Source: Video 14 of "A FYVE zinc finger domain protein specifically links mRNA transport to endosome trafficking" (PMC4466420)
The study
The authors work with the corn smut fungus Ustilago maydis, which can grow as long filaments called hyphae. They use live imaging, deletion strains and protein-binding assays to test what a candidate protein, Upa1, does in hyphae.

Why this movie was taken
It is the reference recording of an endosome marker in a strain that still has upa1, for comparison with a strain lacking it. The strain is AB33rab5a-Gfp, a laboratory strain induced to form hyphae by changing the nitrogen source; imaging was typically 6-9 h after induction. Rab5a, a small G protein that marks early endosomes, is fused to the green fluorescent protein Gfp. There is one panel and one fluorescence channel, shown inverted, so dark means more Gfp signal. There are 150 frames with 150 ms exposure; the printed clock, in seconds, runs from 00.000 to 22.350. Scale bar 10 µm.

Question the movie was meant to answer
How is the Rab5a-Gfp signal distributed along the hypha, and how does it behave over time?

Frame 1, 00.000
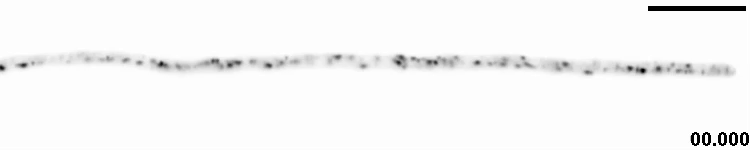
The hypha is a single, highly elongated fungal cell that has to move cargo over tens of micrometres, and early endosomes are among its main long-distance carriers. Rab5a, in its GTP-bound form, sits on the cytosolic face of their membranes, so each Rab5a-Gfp spot reports an endosome or an unresolved cluster of them. From other work in *U. maydis*, kinesin-3 and dynein move these endosomes in both directions along microtubules, and the endosomes carry mRNAs bound by the protein Rrm4 as well as membrane cargo. This strain still has upa1, so the movie sets the normal distribution and motility against which its loss can be judged.

At the start, the endosome population is spread along the whole visible hypha, about 75 µm, right up to the rounded end, which is probably the growing tip. Spots vary in intensity and spacing: some crowd together and others stand alone, with no single dominant accumulation at the end. In the close-up, distinct endosomes lie over a faint haze, probably cytosolic Rab5a-Gfp plus out-of-focus endosomes. Fainter, smeared spots could be moving during the 150 ms exposure or lie out of focus. One frame cannot show which endosomes are travelling, or which way.

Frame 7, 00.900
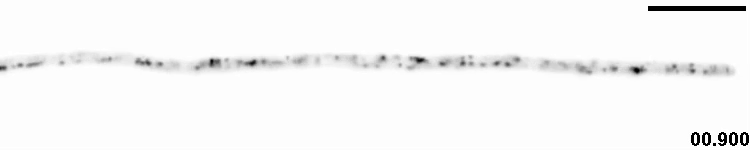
Early endosomes are now clearly travelling both ways along the hypha, as expected if kinesin-3 and dynein drive opposing traffic on microtubules, although neither motors nor tracks are labelled here. In mid-hypha, two neighbouring endosomes overlap into one intense Rab5a-Gfp spot at 00.150, then separate by 00.450. One continues toward the presumed tip. The other heads back at roughly 2 µm/s, far too steadily directed for diffusion, and by 00.900 overlaps a third endosome coming the opposite way. The simplest reading is that endosomes pass each other, since their signal adds when they overlap; a brief contact followed by reversal would look similar, and nothing here demonstrates fusion.

Not every endosome runs at that speed: an intense spot between 9 and 10 µm behind the tip creeps back by only about 0.6 µm, perhaps a local cluster with little net drive. Overall, endosomes still occupy the whole visible hypha, so this traffic reshuffles them without piling them up at the tip.

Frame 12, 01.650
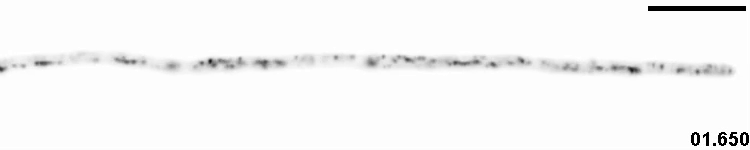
Early endosomes keep crossing in opposite directions along the same stretch of hypha. About 60 µm behind the presumed tip, a closely spaced pair travels away from the tip by about 1.4 µm in 0.75 s, near 2 µm/s, with little change in spacing. Endosomes on either side move toward the tip, and the one farther back runs into the pair head-on about 62 µm back. Such opposed traffic rules out bulk cytoplasmic flow as the main cause and fits transport by separate motor sets, probably on bundled or neighbouring microtubules. The pair may share a track, or simply move in step.

Local accumulations prove short-lived. In mid-hypha, an intense Rab5a-Gfp spot present at 01.050 has broken into weaker spots by 01.500. The slow spot nearer the tip creeps back by another 0.5 µm, to about 10.5 µm, while it weakens and draws out into a row, favouring a loose cluster over one paused endosome, though focus could contribute. Endosomes still occupy the whole visible hypha, with no build-up at the tip.

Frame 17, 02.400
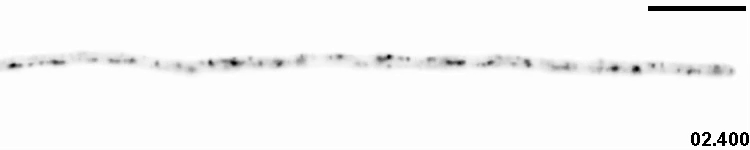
Early endosomes in mid-hypha converge from both sides, showing how traffic alone can create a local accumulation. About 35 µm behind the presumed tip, one endosome creeps tipward while another approaches from the tip side at roughly 1.4 µm/s; by 02.400 they overlap in one intense Rab5a-Gfp spot. A broader group follows the first and ends up beside it. Summed signal explains the spot without fusion; whether they separate will help test this.

Speeds differ sharply among neighbours. One endosome there barely shifts, while a close pair just ahead creeps and then speeds up toward the tip, probably reflecting changes in motor engagement. Far back, several endosomes travel tipward at around 2 µm/s, again roughly in step.

The slow cluster near the tip turns round at about 10.6 µm and has crept some 0.6 µm tipward by 02.400, compact and intense again. That fits a cluster whose members and net drive both change, though refocusing could add to the intensity. The overall distribution is unchanged.

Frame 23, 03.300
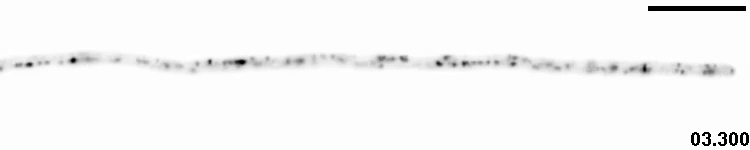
The mid-hypha cluster that formed by converging traffic now comes apart: about 35 µm behind the presumed tip, the intense Rab5a-Gfp spot divides within a few hundred milliseconds, one part leaving tipward at about 2 µm/s while the rest stays near 36 µm and weakens. This favours transient overlap or loose clustering over fusion. Closer to the tip, another bright patch about 28 µm back also divides: one group travels back by about 1.2 µm at roughly 1.4 µm/s, while weaker endosomes remain on its tipward side.

Farthest from the tip, long-range transport continues. One bright endosome speeds up from about 1.4 to over 2 µm/s tipward, leaving weaker endosomes behind. Ahead of it, another runs tipward at roughly 2.5 µm/s, meets an endosome coming back at similar speed, and by 03.300 the two make one intense spot. The combined spot barely advances in the last frame, too briefly to tell a pause from passing.

The slow cluster near the tip has crept about 0.9 µm tipward, so it is not a fixed site. Endosomes still occupy the whole visible hypha.

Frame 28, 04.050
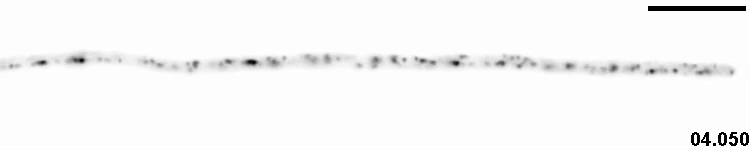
Early endosomes pass one another at full speed, giving the clearest crossing so far. About 46 µm behind the presumed tip, a faint tipward endosome (about 2.3 µm/s) and one heading back (about 1.8 µm/s) overlap at 03.750 and have separated by 03.900, with no obvious slowing. Their paths are offset across the hypha, which suggests separate microtubules. A second faint endosome follows the tipward one at constant spacing, as the earlier in-step groups did.

Just behind them, an intense, elongated Rab5a-Gfp spot also moves tipward, but at only about 1.3 µm/s. It is probably several endosomes moving together, and the lighter pair outruns it. The intense spot far back, probably the product of the last head-on meeting, creeps and broadens instead of splitting cleanly, so some encounters may include a pause.

Endosomes gather about 28 µm behind the tip by 03.600 and are still crowded there at 04.050. The slow near-tip cluster shrinks as it creeps another 0.6 µm tipward, without any lasting apical build-up.

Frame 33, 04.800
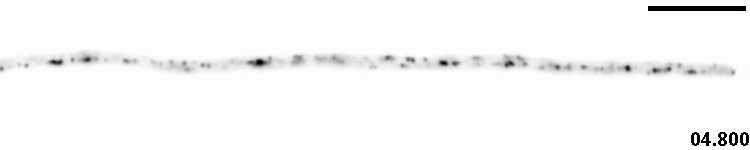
The cluster about 67 µm behind the presumed tip, probably left by the earlier head-on meeting, now breaks up, showing that even endosomes that pause together remain separate carriers. By 04.350 it has resolved into at least three Rab5a-Gfp spots with different behaviours: one leaves away from the tip at about 2.4 µm/s, a second drifts slowly the same way, and the brightest creeps about 0.6 µm tipward and then stalls. Neighbours at the same place thus differ in motor activity. Direction does not name the motor here: other work finds microtubules of both polarities bundled in the middle of these hyphae and of one polarity only near the ends (PMC5476193), so either kinesin-3 or dynein could carry an endosome away from the tip this far back.

The departing endosome soon overlaps an intense spot coming tipward at about 2 µm/s, probably several endosomes, which keeps going until at least 04.650. Around 49 µm behind the tip, the slower intense spot averages about 1 µm/s and nearly stops by 04.800. Another accumulation, about 23 µm back, forms and weakens within half a second. Endosomes stay spread along the hypha, without apical build-up.

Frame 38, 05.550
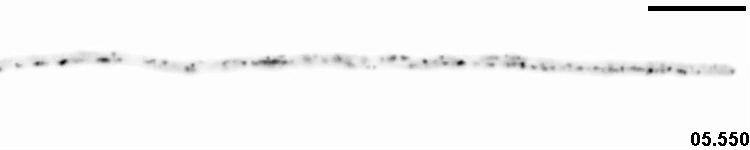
The cluster about 49 µm behind the presumed tip now loosens, extending the pattern that accumulations are temporary gatherings of independently moving endosomes. One intense Rab5a-Gfp spot at 04.800 becomes two lobes by about 05.100, and by 05.550 a weaker row about twice as long. The brightest part creeps tipward by about 1 µm to 05.400, while one endosome leaves the opposite end at just over 2 µm/s. Another, coming back from the tip side at similar speed, reaches the cluster's tipward edge, so arrivals lengthen the row too. A small endosome beside the cluster barely moves, again excluding bulk flow; it is probably paused or off the track in use.

Farther back, the bright group that stalled near 66 µm sets off again and runs about 1.7 µm tipward at over 2 µm/s, so its stop was a pause of only a few hundred milliseconds, and several endosomes can restart as one unit.

About 22-26 µm behind the tip, endosomes line up in two files side by side across the hypha, consistent with separate microtubules. Endosomes remain distributed along the hypha, without an apical pile-up.

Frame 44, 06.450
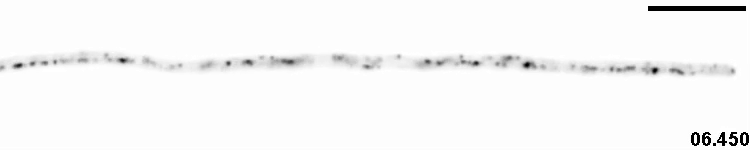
The cluster about 49 µm behind the presumed tip completes its breakup: its row of endosomes parts into two groups roughly 4 µm apart by 06.450. The tipward group stays compact, and its brightest part advances by about 1.5 µm in 0.9 s, while a rear pair draws together into one intense Rab5a-Gfp spot that creeps the other way. The split thus probably reflects opposite net motor activity in neighbouring endosomes, or oppositely oriented tracks. The bright group that had restarted from 66 µm keeps running meanwhile, without a break, and covers about 2 µm to reach 62 µm.

The small endosome beside the 49 µm cluster holds still until 06.150. Its spot then gives way to two: one moves tipward, and a fainter one moves back at roughly 2.5 µm/s. It may have been an unresolved pair, or a passing endosome may have overlapped it; fission is possible but not shown.

About 21 µm behind the tip, a tipward group and endosomes coming back from the tip side meet and form a compact accumulation that stays put from 06.150. Sparse stretches open just ahead of it and near 42 µm, so the spread is patchy, still without apical build-up.

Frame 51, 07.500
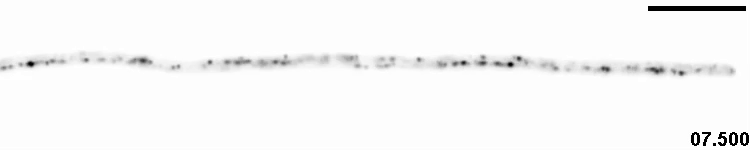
The compact accumulation about 21 µm behind the presumed tip, which had stayed put, now leaves as one unit, so its stop was a pause. It travels away from the tip at a steady 1.6-1.7 µm/s for the whole interval and keeps its shape, unlike the clusters that broke apart. It may be one Rab5a-rich endosome or a tight group on one track; this far from the tip, direction alone does not show whether dynein or kinesin-3 pulls it.

On the other side of the hypha, a diffuse group creeps about 1 µm tipward, gathers into a compact spot about 22 µm back, and then almost stops. The departing endosome passes alongside without slowing, strengthening the case for separate microtubules. By 07.500 it reaches a slower neighbour on its own side.

Farther back, the bright group that left 66 µm keeps running tipward at about 2 µm/s, from about 62 to 60 µm, and overruns a smaller spot that was almost still near 60 µm. A faint pair about 57 µm back, ahead of it, hardly moves. Running and stopped endosomes thus share the same stretch. Both sparse stretches partly refill, keeping the distribution broad without apical build-up.

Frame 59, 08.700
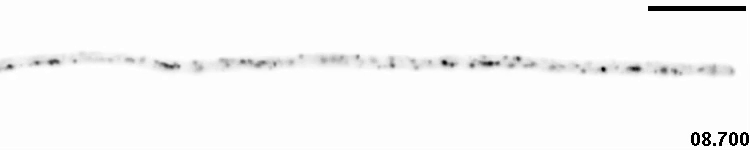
The bright endosome group now reaches the faint pair 57 µm from the presumed tip and slows for the first time since it left 66 µm, ending a tipward run of about 8 µm. It is an intense Rab5a-Gfp mass at 07.950, still near 2 µm/s, and leaves weaker endosomes behind. As it nears the pair it slows and strings out, forming a row about 2.5 µm long that overlaps them by 08.700. The pair holds position while the group approaches, so it is not being carried along; its endosomes are probably disengaged from motors or anchored. Stretching could mean that members of the group have different motor activity, or that traffic is obstructed here.

Just tipward, an endosome heading back at nearly 2 µm/s passes a fainter neighbour, then slows almost to a halt, so both directions of transport include pauses here.

Nearer the tip, the accumulation about 8 µm back divides. One part stays near 7 µm, while the other heads away from the tip at about 1.8 µm/s and overlaps a still endosome near 10 µm. An intense spot at 13 µm holds its place. Traffic near the end thus runs both ways, without an apical pile-up.

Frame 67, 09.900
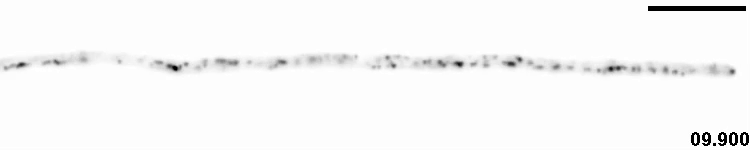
Endosomes that gather in one place can still leave in opposite directions: the row about 25 µm behind the presumed tip divides by 09.150 into two intense Rab5a-Gfp spots, over 2 µm apart. The front one hesitates briefly near 24 µm and then runs tipward at about 2 µm/s, reaching nearly 22.5 µm by 09.900. The rear one heads back at around 2 µm/s and meets a weaker, slowly advancing spot; by 09.750 they make one intense accumulation. One cluster's breakup thus feeds the next, through opposed motors or oppositely oriented tracks. A faint endosome on the other side of the hypha holds still while the row splits beside it, so local flow cannot explain the separation.

About 57 µm back, the slowed group neither passes nor disperses. It compacts into an intense spot by 09.900, favouring a shared pause over motor-driven stretching, although obstruction remains possible.

The group heading back from near 10 µm meets the spot at 13 µm, which shifts tipward, and they converge near 12 µm. At the apex, an endosome runs in from just behind and stops within 0.5 µm of the end by 09.450, where it makes a compact spot but not a large pile-up.

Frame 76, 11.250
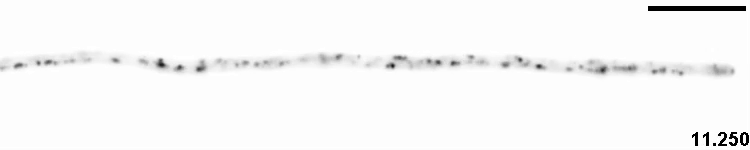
The stalled group about 57 µm from the presumed tip splits, so its shared pause ends unequally for its members. The intense Rab5a-Gfp spot stretches into a row by 10.350, with at least one endosome lengthening the rear. By 10.800 a single endosome stands apart at the front, where it stays almost still. The intense rear spot then leaves away from the tip at nearly 2 µm/s. In this fungus such turns come from dynein binding or from kinesin-3 hopping to an oppositely oriented microtubule (PMC4148197); the movie cannot tell which.

A small endosome comes back from the tip side at a steady 1.9 µm/s and slips past the group along the other side of the hypha without slowing. Any obstruction is therefore not across the whole hypha. The intense spot starts moving just as this endosome draws level, and the two continue in step; coupling is possible, but coincidence is not excluded.

The bright group running tipward from 25 µm overlaps a still endosome near 22 µm at 10.350, then leaves it behind at about 2 µm/s. The crossing makes only a momentary accumulation. The cluster near 12 µm loosens, and the endosome at the apex moves back by about 0.7 µm, so the tip still does not collect endosomes.

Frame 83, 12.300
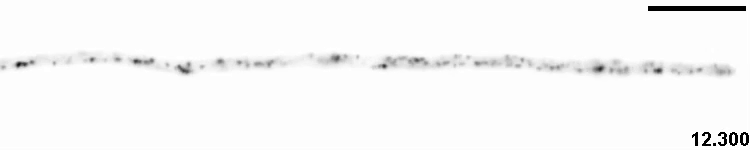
The stretch about 57 µm behind the presumed tip again delays endosomes, now from the opposite direction, but does not stop them all. A bright pair coming back from the tip side at nearly 2 µm/s slows as it nears the endosome left almost still there. The fainter member nearly halts by 12.150; the brighter one, on the other side of the hypha, keeps creeping at over 1 µm/s and is almost level with the still endosome by 12.300. A small endosome runs tipward past them at roughly 2 µm/s. Slowing could reflect microtubule ends or a crowding organelle that affects only some endosomes; chance remains possible.

The intense spot that had just left this site travels only about 0.5 µm further before stopping at 11.550. The smaller spot beside it stops too, favouring coupling or a shared obstacle over coincidence. By 12.000 the accumulation has loosened into a row, and a faint endosome then leaves its front tipward.

Nearer the tip, the bright group that set off from 25 µm completes a run of about 6 µm, then slows, spreads and stops near 18 µm. Another spot intensifies near 8 µm, without apical build-up.

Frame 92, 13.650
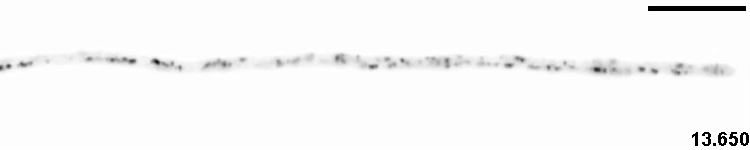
Endosomes now stream away from the presumed tip at three places far back. Near 57 µm, the bright endosome that had been creeping past the still one emerges on its far side by 12.750 and speeds up to almost 2 µm/s, so it had been delayed, not captured. By 13.650 it leads a row about 2.4 µm long. The resident endosome at the tipward end stays within about 0.1 µm throughout, so local flow did not carry the row back. Part of this site's brightness is therefore simply traffic overlapping one paused endosome.

The next row, near 60 µm, contracts into one intense Rab5a-Gfp spot by 12.600, helped by an endosome arriving tipward from behind, holds until 12.900, then reopens into a row whose brightest part shifts back almost 1 µm by 13.650. Such reversible gathering favours crowding over fusion. Another cluster, near 73 µm, also divides, part of it moving back. A shared cue could explain the similar timing, but chance may suffice.

Near 36 µm, a compact group creeps about 1.2 µm away from the tip, at only 0.9 µm/s. The spot about 8 µm back divides, one part heading back and one staying, while the accumulation near 14 µm persists. There is no apical pile-up.

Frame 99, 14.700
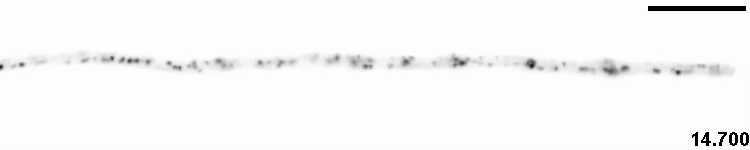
Endosomes about 21 µm behind the presumed tip now gather from both directions and from both sides of the hypha. One bright group creeps tipward at roughly 1 µm/s toward an endosome that is almost still; another comes back from the tip side at about 1.8 µm/s along the opposite edge, and by 14.700 they overlap in one intense Rab5a-Gfp mass. A smaller group beside them divides: part joins this mass, while another endosome heads back at about 1.7 µm/s. Two faint endosomes near the hyphal edge hardly move meanwhile, so local flow explains neither movement. Accumulations have formed near here before, which makes a local obstacle possible, though chance is not excluded.

About 28 µm back, another accumulation forms by 14.100, mainly from a group creeping tipward at about 1 µm/s, and elongates tipward by 14.700.

Farther back, the compact groups near 60 µm open into an evenly spaced row almost 5 µm long, probably endosomes in single file on one microtubule or bundle. The group near 37 µm keeps creeping away from the tip, while the accumulation near 14 µm creeps about 1 µm tipward. There is still no apical pile-up.

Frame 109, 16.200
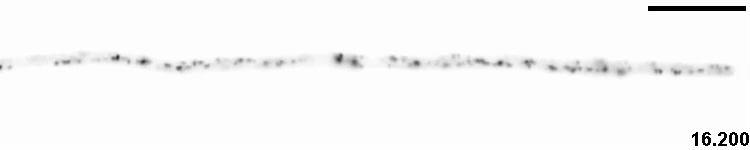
The accumulation about 21 µm behind the presumed tip breaks up within 0.3 s, so that gathering was brief too. Its brightest part loosens from the mass and heads away from the tip, slowly at first, then as a pair of endosomes at just over 2 µm/s. The remainder stays almost still, which again argues against local flow.

From the group about 28 µm back, endosomes string out toward the tip, the leading one at nearly 2 µm/s. The two streams meet about 24 µm back at 16.200 in one intense Rab5a-Gfp spot, most simply summed signal; separation afterwards would confirm passing.

Near 57 µm, weaker endosomes come and go around the resident one, which does not move, so the site looks crowded at 15.750 and sparse by 16.200. The row near 60 µm regroups into two compact clusters, so its even spacing was temporary. Near 40 µm, a group coming back from the tip side joins an endosome that has not moved, and the slow group behind it on the tipward side has crept back to about 38.7 µm. The cluster near 12 µm divides, one part heading back, leaving no apical pile-up.

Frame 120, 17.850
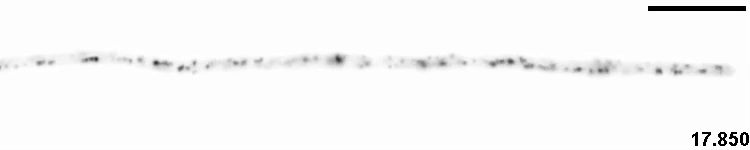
The two endosome clusters that regrouped near 60 µm behind the presumed tip now travel apart, widening the gap between them from about 3 to nearly 7 µm. The rear cluster heads away from the tip at roughly 1.5 µm/s as a compact unit. The front one advances about 1.6 µm tipward and stalls by 17.550, close to the 57 µm site, which fits a local obstacle but does not prove one. A faint endosome between them holds still throughout, so flow cannot explain the separation.

The front cluster also exchanges members. A small endosome comes back from the tip side at about 2 µm/s and joins it by 16.800, while another leaves its rear by 17.550, away from the tip. Clusters can therefore advance while individual endosomes enter or drop out.

The meeting near 24 µm resolves within 0.3 s into spots on either side, as passing would, though identities are lost and most then stall. Near 40 µm, the slow group that has been creeping away from the tip reaches the still endosome there by about 17.400, and the two merge into one intense Rab5a-Gfp mass. Again traffic meeting a paused endosome makes an accumulation. The tip still gathers no pile-up.

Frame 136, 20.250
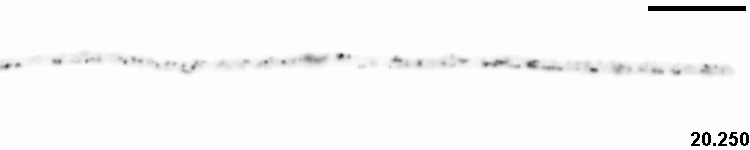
The slow group that joined the still endosome about 40 µm behind the presumed tip now comes out on the far side, so two carriers that looked merged remain distinct. The broad Rab5a-Gfp mass shifts back by about 1.6 µm between 18.300 and 19.800, slowing to well under 1 µm/s, then stretches by 20.250. The compact endosome stays behind near 40 µm and stands clear of it again from 19.050. Most simply this is the same mass that has crept away from the tip since it lay near 35 µm at 11.250, at about 0.9 µm/s. It is probably many closely packed endosomes, partly out of focus; its slowness could reflect drag or opposed motors.

The rear cluster that had been travelling away slows near 66 µm, and from about 18.900 its larger part leaves again at about 2 µm/s, reaching 69 µm and leaving one endosome at 66 µm. Its stop was a pause.

Endosomes gather again about 22 µm back, remain concentrated there until 19.500, and then divide, the brightest part moving tipward. This recurrence keeps a local obstacle possible. The 13 µm group divides too, part of it moving tipward. Endosomes still occupy the whole visible hypha, without apical build-up.

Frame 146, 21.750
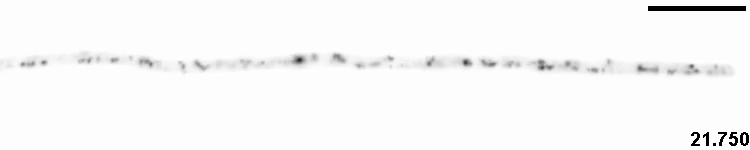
The endosome accumulation about 25 µm behind the presumed tip persists while its members change, showing that a cluster can be a moving balance of arrivals and departures. Its row tightens into an intense Rab5a-Gfp core by 21.000. A small endosome from the tip side reaches it at about 2 µm/s, while others leave its rear at about 1.7 µm/s. The core then loosens and drifts back, and endosomes gather in a new intense spot about 27 µm back.

Just ahead, two groups side by side across the hypha creep 0.8-1.4 µm tipward until 21.300, then stall near 19 µm. Opposite drifts so close together again exclude bulk flow.

The cluster that left 66 µm meets an endosome running tipward at about 1.7 µm/s. They overlap near 71 µm at 21.300, and by 21.750 spots move on in both original directions, most simply a passing between compact groups without lasting contact.

The mass retreating from 40 µm contracts into an intense spot near 44 µm, so its stretching was reversible. Near 55 µm, endosomes line up in a hooked curve, perhaps around an organelle. Another group runs tipward past 10 µm, but there is still no large apical pile-up.

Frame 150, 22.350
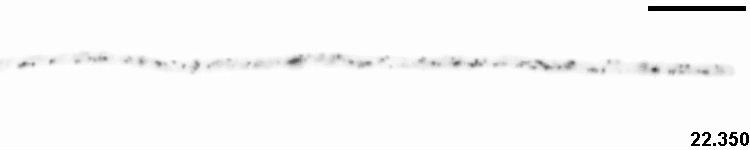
The last frames repeat the main behaviour: early endosomes gather, exchange members and separate. The intense Rab5a-Gfp spot about 27 µm behind the presumed tip splits by 22.050. Its larger part heads away from the tip at roughly 1.5 µm/s, while a small endosome creeps tipward into the next row by 22.350. That row itself drifts back as the faint group ahead of it advances, so opposed transport again explains more than flow.

The hooked curve near 55 µm breaks into a compact spot and separate endosomes, making it weak evidence for an organelle. The 45 µm mass persists, creeping back and elongating. A group running tipward reaches a still endosome near 8 µm and overlaps it, so even close to the tip a tight spot can be a brief meeting.

After 22 s, endosomes still occupy the whole visible hypha. The last 5 µm hold about 7% of the Rab5a-Gfp signal, as expected from their share of the length, so there is no apical pile-up. Total signal has fallen by about 40%, most simply bleaching. This upa1-containing strain therefore combines vigorous bidirectional traffic with a steady broad distribution; Upa1's contribution requires comparison with the deletion strain.

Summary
The hypha keeps early endosomes spread along its length by moving them both ways. Kinesin-3 and dynein on microtubules are known from other work to drive this; neither is labelled here. In the middle of these hyphae microtubules of both polarities are bundled (PMC5476193), so direction alone does not name the motor. At 00.000, Rab5a-Gfp marks endosomes along all of the roughly 75 µm in view. Individual endosomes travel steadily at about 1.5-2.5 µm/s in both directions, too directed for diffusion, while close neighbours pause or creep. Opposed endosomes pass without obvious slowing at 03.750-03.900, on paths offset across the hypha.

Endosomes repeatedly gather and separate: a cluster about 49 µm behind the presumed tip forms a row by 05.550 and parts by 06.450. Other groups run far as units: one covers about 8 µm tipward, from 66 to 58 µm, between 04.950 and 08.400, and another about 6 µm, from 24 to 18 µm, by 12.300. A slower mass creeps about 10 µm away from the tip from 11.250 to the end, overlapping a still endosome near 40 µm on the way. A few endosomes stay put for seconds, notably near 57 and 40 µm, and traffic overlapping them makes brief accumulations. At 22.350 the endosomes still occupy the whole visible hypha, without a large apical pile-up.

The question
For this hypha, the movie answers clearly in qualitative terms. Rab5a-Gfp lies in many discrete endosomes and changing clusters along the whole visible length, over a faint haze; 00.000, 08.700, 14.700 and 22.350 show the broad distribution persisting. The last 5 µm hold 5-8% of the signal throughout, about their share of the length. The endosomes move both ways, pause, restart and pass one another; 00.150-00.900 and 03.600-04.050 show opposed traffic best. Total signal falls by about 40%, most simply bleaching, so slow fading should not be read as loss of endosomes. Run lengths, pause frequencies and the moving fraction remain only partly answered, because crowding and focus hide identities. One hypha gives no sense of variation, and Upa1's contribution cannot be judged without the deletion strain.

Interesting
1. Endosomes slow, stop or turn about 57 µm (08.700-17.550) and gather 21-25 µm (14.700-21.000) behind the presumed tip. Microtubule ends or an organelle may locally delay them, but at 57 µm much of the crowding is traffic overlapping one resident endosome, and some endosomes pass it. Confidence is low. Longer kymographs with labelled tubulin, nuclei and vacuoles, compared with randomised pause positions, would test this.

2. Clusters disperse into separate endosomes, sometimes in opposite directions (04.800-06.450, 08.700-09.150). Crowding without fusion, with direction set endosome by endosome through motors or track polarity, would explain this. I am confident that clusters separate, less so about the cause. Photoactivating single endosomes while imaging kinesin-3, dynein and microtubule polarity would test both parts.

3. Some endosomes travel or stop together: a closely spaced pair (01.050-01.650), two that move and stop in step (10.800-11.550), and groups that run 6-10 µm as one bright mass. They could be tethered, share a track or merely coincide; chance is least likely for the long shared runs. Confidence is low to moderate. Faster two-colour imaging with tubulin, and correlation of neighbours' movements against chance, would distinguish these.

